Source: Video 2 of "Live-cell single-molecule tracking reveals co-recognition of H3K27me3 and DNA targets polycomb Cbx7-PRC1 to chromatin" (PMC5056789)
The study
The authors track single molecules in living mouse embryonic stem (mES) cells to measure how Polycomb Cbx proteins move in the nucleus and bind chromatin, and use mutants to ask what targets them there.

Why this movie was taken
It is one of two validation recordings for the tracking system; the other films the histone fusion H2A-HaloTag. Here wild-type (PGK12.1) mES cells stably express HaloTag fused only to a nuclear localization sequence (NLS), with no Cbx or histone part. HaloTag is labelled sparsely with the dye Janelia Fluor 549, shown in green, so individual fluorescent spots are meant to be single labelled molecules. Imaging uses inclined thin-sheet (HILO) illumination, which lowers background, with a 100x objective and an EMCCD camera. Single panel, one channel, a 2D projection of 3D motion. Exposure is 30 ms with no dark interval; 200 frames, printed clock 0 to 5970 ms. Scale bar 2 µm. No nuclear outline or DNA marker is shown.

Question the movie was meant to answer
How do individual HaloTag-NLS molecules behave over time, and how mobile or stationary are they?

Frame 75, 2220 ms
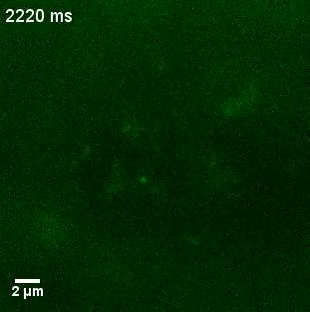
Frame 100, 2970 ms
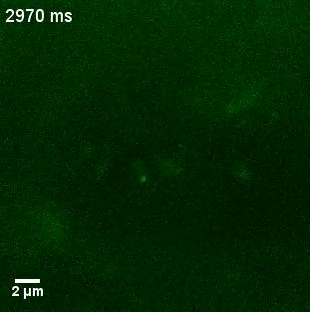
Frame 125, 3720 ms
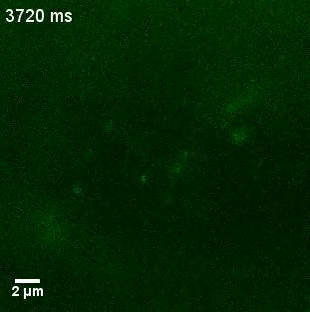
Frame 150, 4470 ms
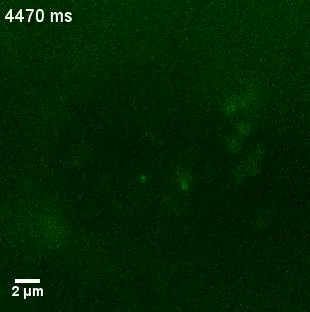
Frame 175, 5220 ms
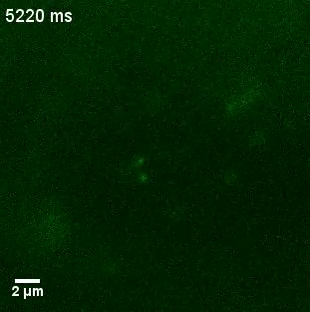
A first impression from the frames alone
A HaloTag-NLS signal with no chromatin-binding part arrives and then stays fixed for about 4 s. Seen: a faint signal wanders about 1 to 0.7 µm away from 1800 ms. A brighter compact spot stands within 0.3 µm by 1980 ms, then keeps its place within about 0.1 µm to 5970 ms with no clear loss step. Established: small unanchored nuclear proteins diffuse at several µm²/s and should cross and leave the focal layer within tens of milliseconds. Inference: one particle was probably captured. Candidates are a misfolded tag caught on a nuclear structure, a small multi-dye aggregate, released ligand-dye stuck to a hydrophobic site, or a rare long contact. Arrival during the movie argues against something fixed from the start, although a second molecule could have taken over at the brightening.

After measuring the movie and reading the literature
A tag-only nuclear molecule sticks for four seconds
In one control cell whose labelled protein has no chromatin-binding part, one glowing particle appears mid-film and then moves as little as a histone for the last four seconds; this is real, but occasional sticking of bare tags is already known.

What would name the cause was not filmed: there is no dye-only cell, no DNA marker and no second HaloTag-NLS movie. What follows rests on one event in one cell.

The film was taken to show that a HaloTag carrying only a nuclear localization signal keeps moving. One particle does not. Nothing stands at its site in the first 60 averaged frames. A dimmer, broader spot lingers 0.7-1.0 µm away in frames 61-66, mostly brightening, and in frame 67 a compact spot stands 0.2 µm from the final site. It is then present in 134 of 134 frames, with a position spread of 0.067 µm.

Was the arrival seen? Probably. A chain of detections this long ends beside a random place in about 0.3% of trials, but beside this very site in 1 of 60 earlier frames, and there is a half-micrometre jump at the end. A second molecule taking over stays possible.

How fixed is it? As fixed as a histone: its mean squared displacement over 30 ms to 1 s matches two sharp H2A-HaloTag spots and lies within the range of seven Cbx7 spots. Its apparent diffusion coefficient, 0.035 µm²/s, is close to the authors' chromatin-bound value of 0.032. That fits attachment to chromatin or another still structure; which one is untested.

Is it one molecule? Not settled. It is 1.5-1.7 times as bright as the median sharp spot in the two larger comparisons, though 10 of 59 others match it. Its only change is a drop of about a quarter, not a half. Lasting four seconds is uncommon but not exceptional: 7 of 28 H2A tracks did. I put nonspecific holding of a labelled tag at about 60%, with a small aggregate and stuck free dye at nearly 20% each.

The source paper calls almost every HaloTag-NLS molecule mobile. Its histogram nevertheless includes a few percent of tracks at this slow value, absorbed into a broad component. Its track-length plot ends near 95 frames, and its residence-time table has no HaloTag-NLS row. So the class is plotted but not discussed.

The literature makes it ordinary. HaloTag alone is the baseline for long-lived events with the same dye, HaloTag-NLS in mouse ES cells has a reported 11% bound fraction, and SNAP-tag alone shows a large long-bound fraction. What remains is one clear example. The decisive follow-up is to count holds in dye-only and HaloTag-NLS cells at the residence-time settings used for Cbx7.

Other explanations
Causes (with the 60% above these share 100%):
1. Free dye-ligand caught on a hydrophobic site, about 17%. For: one wash and 30 min in medium. Against: nothing in the film; no dye-only cell, so inseparable from the leading reading.
2. Small aggregate or two-dye particle, about 18%. For: flux 1.5-1.7 times the median sharp spot; no complete loss in 4 s, which only a quarter of H2A tracks match. Against: some other sharp spots are as bright (10 of 59); those with flux below it may be slightly defocused or blurred. The 23% drop is not one dye of two; it also fits defocus (sigma 2.26 to 2.36), and long-held spots in the other movies show ratios of 0.57-1.8.
3. Debris, hot pixel, codec ghost, stage artefact, or a source already there that turned on, about 5%. Against: dark for 66 frames, PSF width, jitter; no refocusing of neighbours seen.
Separate question, was the capture itself seen? About 80% yes. A second molecule may have taken over at frame 67 (about 20%): there is a 0.5-0.6 µm jump, the frame 67-68 positions step back, and same-site chains occur in 1 of 60 frames; of 45 bright spots elsewhere, 4 also had a chain of 5 or more, so such a chain is not unique to capture.

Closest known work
NEAREST: PMC5482060 (passages opened). HaloTag alone with JF549 under HILO is the control; long-lived events of unliganded GR and PR are 'comparable to that of HaloTag alone'. Same: bare HaloTag has a small long-lived stationary tail. Differs: other cells, fractions; supplementary figure not seen.
PMC7873255 (passages opened): HaloTag-3xNLS in mouse ES cells, HILO, 11% bound by Spot-On, stated not to bind chromatin specifically. Differs: 15 ms tracks, no capture described in the passages read.
PMC9090491 (passages opened): SNAP-tag alone, 'surprisingly high DNA affinity', long-bound fraction 32-37%; cites an earlier report. Differs: other tag.
PMC5809147 (passages opened): Halo-3xNLS overwhelmingly unbound; motion blur doubles its apparent bound fraction, which cannot make a 134-frame hold.
PMC4507003 (passages opened): quasi-immobile, chromatin-like TetR at scattered nonspecific sites, mediated by its DNA-binding domain; weaker match.
PMC5621771 (passages opened): same group's labelling protocol; no dye-only control in the passages read.
LEFT AS NEW: only a single on-film example with a probable arrival; not a new phenomenon.

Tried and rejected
Early source at the site: none. Intensity steps: one drop of about 23%; a second change point gained little. Aggregate test by brightness: came out partly against a single ordinary molecule (1.5-1.7 times median), so that rival was raised. Chance-arrival test repeated with a same-site null: 1 of 60, weaker than the random-site 0.26%. H2A spot counts (28 to 9) replaced by per-track survival, 7 of 28. Drift from edge bodies: centroids too diffuse to use. Other NLS holds: (178,170), frames 92-148, D 0.149, broad; (110,143), frames 45-64, D 0.096, dimmer; neither as fixed. Brightness not compared across movies (display scaling differs). Hold counts in dense Cbx movies are approximate; some tracks are mobile or mislinked. Searches found no direct dye-only nuclear hold.

